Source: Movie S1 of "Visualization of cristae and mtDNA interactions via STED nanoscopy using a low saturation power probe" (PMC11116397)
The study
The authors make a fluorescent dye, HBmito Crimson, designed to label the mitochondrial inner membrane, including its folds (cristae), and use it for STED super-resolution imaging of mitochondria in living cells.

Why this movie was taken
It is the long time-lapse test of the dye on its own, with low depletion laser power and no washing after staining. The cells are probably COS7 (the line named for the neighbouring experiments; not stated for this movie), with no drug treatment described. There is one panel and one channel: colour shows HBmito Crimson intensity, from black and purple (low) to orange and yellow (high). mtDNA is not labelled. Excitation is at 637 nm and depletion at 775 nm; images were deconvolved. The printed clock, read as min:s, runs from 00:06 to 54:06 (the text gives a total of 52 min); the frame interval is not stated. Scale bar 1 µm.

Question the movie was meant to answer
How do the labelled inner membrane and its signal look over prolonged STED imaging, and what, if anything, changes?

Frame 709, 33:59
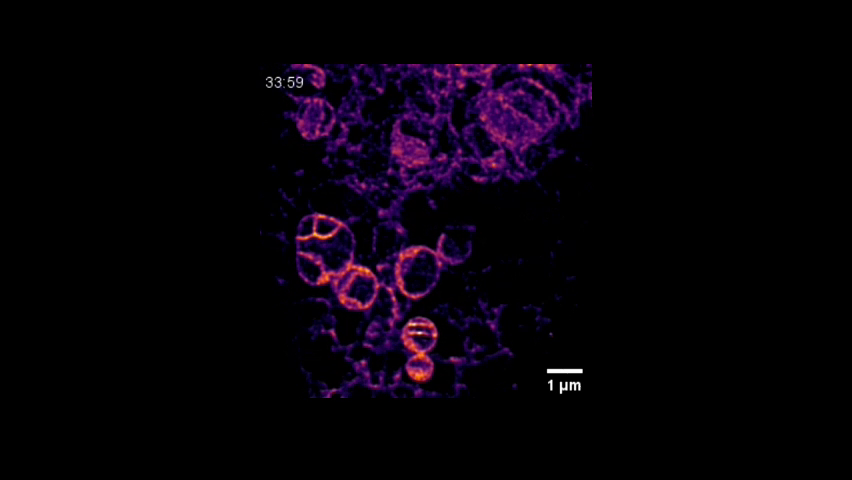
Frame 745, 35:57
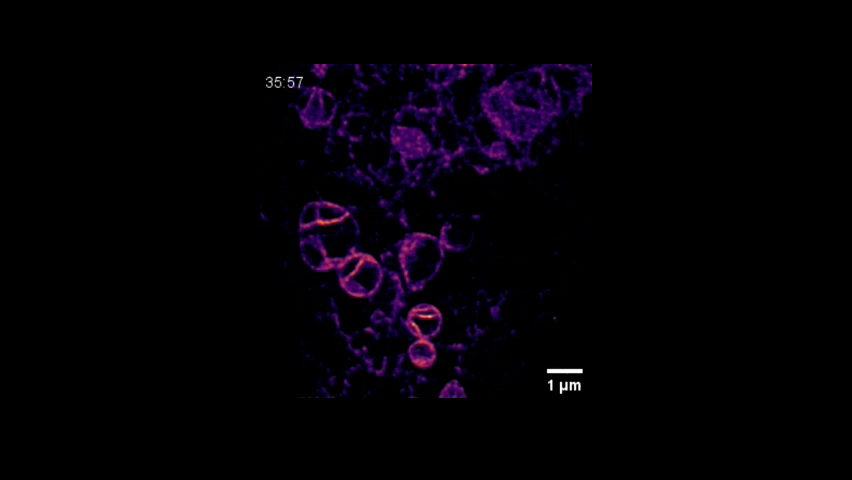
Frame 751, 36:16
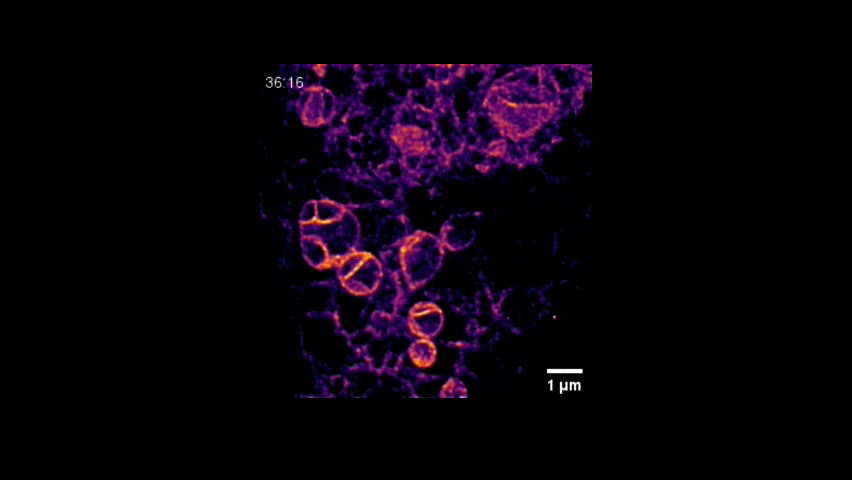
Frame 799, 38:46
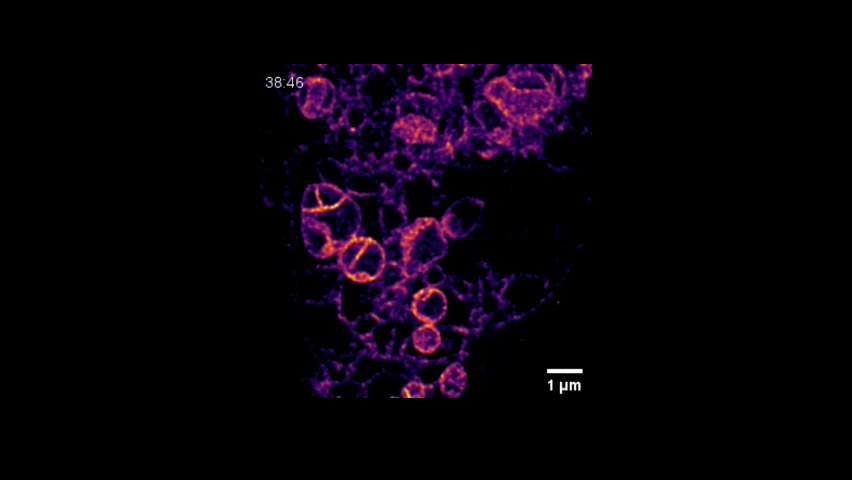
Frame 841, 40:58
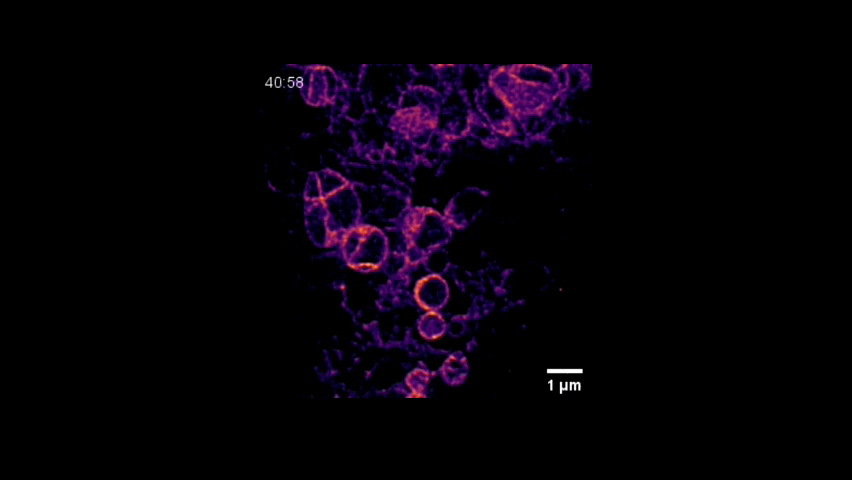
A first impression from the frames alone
Swollen half loses its rim, leaving a compact angular block of cristae. Frames: until about 29:23 this mitochondrion is a round rim around open matrix with a dense cristae cap. The rim is only a fragment by 32:31 to 33:59 and is not visible at 35:45. An angular, mottled, sometimes striated block then persists to at least 49:37. The notes stop following it at about 30:26. Inference: the swollen compartment may have burst or collapsed while the stacked cristae held together without a visible envelope, which would suggest that packed cristae resist damage better than expanded boundary membrane. A turned mitochondrion, seen through its cap, is the main alternative.

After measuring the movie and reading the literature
Swollen mitochondrion keeps its rim; no burst seen
A swollen mitochondrion that seemed to lose its outline and leave a bare block of inner folds in fact still shows its upper outline arching over that block; the arc only became hard to see as its interior filled with signal and its surroundings with stained clutter.

What could not be tested comes first: there is one plane, one dye and deconvolved, compressed frames, so whether the envelope is closed in three dimensions, and what the outer membrane does, is unknown. The case is one mitochondrion in one movie.

The claim was that this mitochondrion lost the thin rim of its swollen half and left a naked block of cristae. The block is real: the former cristae cap becomes compact and mottled and persists until it reaches the upper edge of the field. The loss of the rim is not supported.

After registering the movie to the drifting block, a band lies about 1 um above the block centre from frame 600 to about 910, when it leaves the field. In 13 consecutive 20-frame windows a rim peak appears at 10 to 14 of 14 angles, including 14 of 14 at frames 721-780, when the rim was said to be gone. Random positions matched its extent and smoothness in at most 3% of cases in 12 of 13 windows; the visible early rim, as positive control, scored 2%. At 75 degrees the rim brightened from 81 to 216 units and from 0.52 to 0.87 of the block. The dark lumen beneath filled with signal and strands thickened around it, which hid the rim. It is easy to see again at about frames 801-945, at a distance of 35 rather than 42-43 px. This is close to the first reader's own refuting result.

Several measurements went the other way. Window 701-720 scored 14%. Straight above the block the ridge cannot be followed at 741-790, and whole-track scores overlap the null. Earlier rim scores were matched by 10% and 5% of random positions in 701-780. Another score found nothing, but missed the obvious early rim too. The fan test came after these and its windows are not independent. A brief local opening, or replacement by another strand, remains possible but unlikely.

Why the lumen filled is untested: shrinkage, tilt, focus and dye redistribution all fit. One neighbour also turned mottled while keeping an outline. By eye, none of three other movies shows a rimless block.

The paper prints this field in Fig. 2e and Fig. S7 as evidence of photostability, and the block looks rimless at that size. The nearest paper I opened, PMC9907107, already reports swelling and signal diffusion under STED. Nothing is left as new; the idea that packed cristae outlast a burst boundary membrane has no support here.

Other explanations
(1) Burst or collapse leaving the cristae stack bare: about 5%. For: weak 90-degree ridge in 690-790; fan result 0.14 at 701-720. Against: 14/14 angles at 721-780 and a later full upper arc at slightly smaller radius.
(2) The later arc is another membrane (cytoplasmic strand or neighbour) replacing a lost rim: about 10%. For: curved strands are common and single scores overlap the null. Against: no gap longer than one 20-frame window in the fan test, and the band does not jump in kymographs. Not testable without a second marker.
(3) Turning or focal change of an intact mitochondrion: a version of the best explanation; cannot be separated from real lumen filling in one plane.
(4) Bleaching or display scaling: whole-movie brightness varies, but the rim became brighter, also relative to the block, so bleaching of the rim is not the cause.

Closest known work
PMC9907107 (opened, passages) is nearest: COS-7 cells with PKMO 0.9 under STED show drastic mitochondrial swelling and signal diffusion after few frames. Same: swelling and signal spread under STED. Different: dye, duration, no bare-block case in the passages.
PMC11116397 (opened): same movie; this mitochondrion not described.
PMC10691360 (opened, passages): photo-oxidation in HeLa by SIM; swelling, inner structure fusion, contrast loss attributed partly to transient focus loss; cites membrane ruptures by others under high irradiation.
PMC7382495 (opened, passages): width and intensity change faster at higher STED power.
PMC11385563 (opened, passages): commentary; no such event found.
PMC6361589 (not opened; abstract): Bax-linked outer-membrane rupture with cristae unfolding.
Left as new: nothing, since the rim loss is not supported.

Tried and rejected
The first crops followed the large upper-right mitochondrion by mistake; kept only as a neighbour view. The smooth-path score failed its positive control. Single-score and whole-track nulls were not decisive. Keyword searches for cristae stacks outlasting the boundary membrane gave no match in titles or openings. Tests needed but impossible here: z-stack, outer-membrane and matrix markers, correlative EM, undeconvolved raw frames.

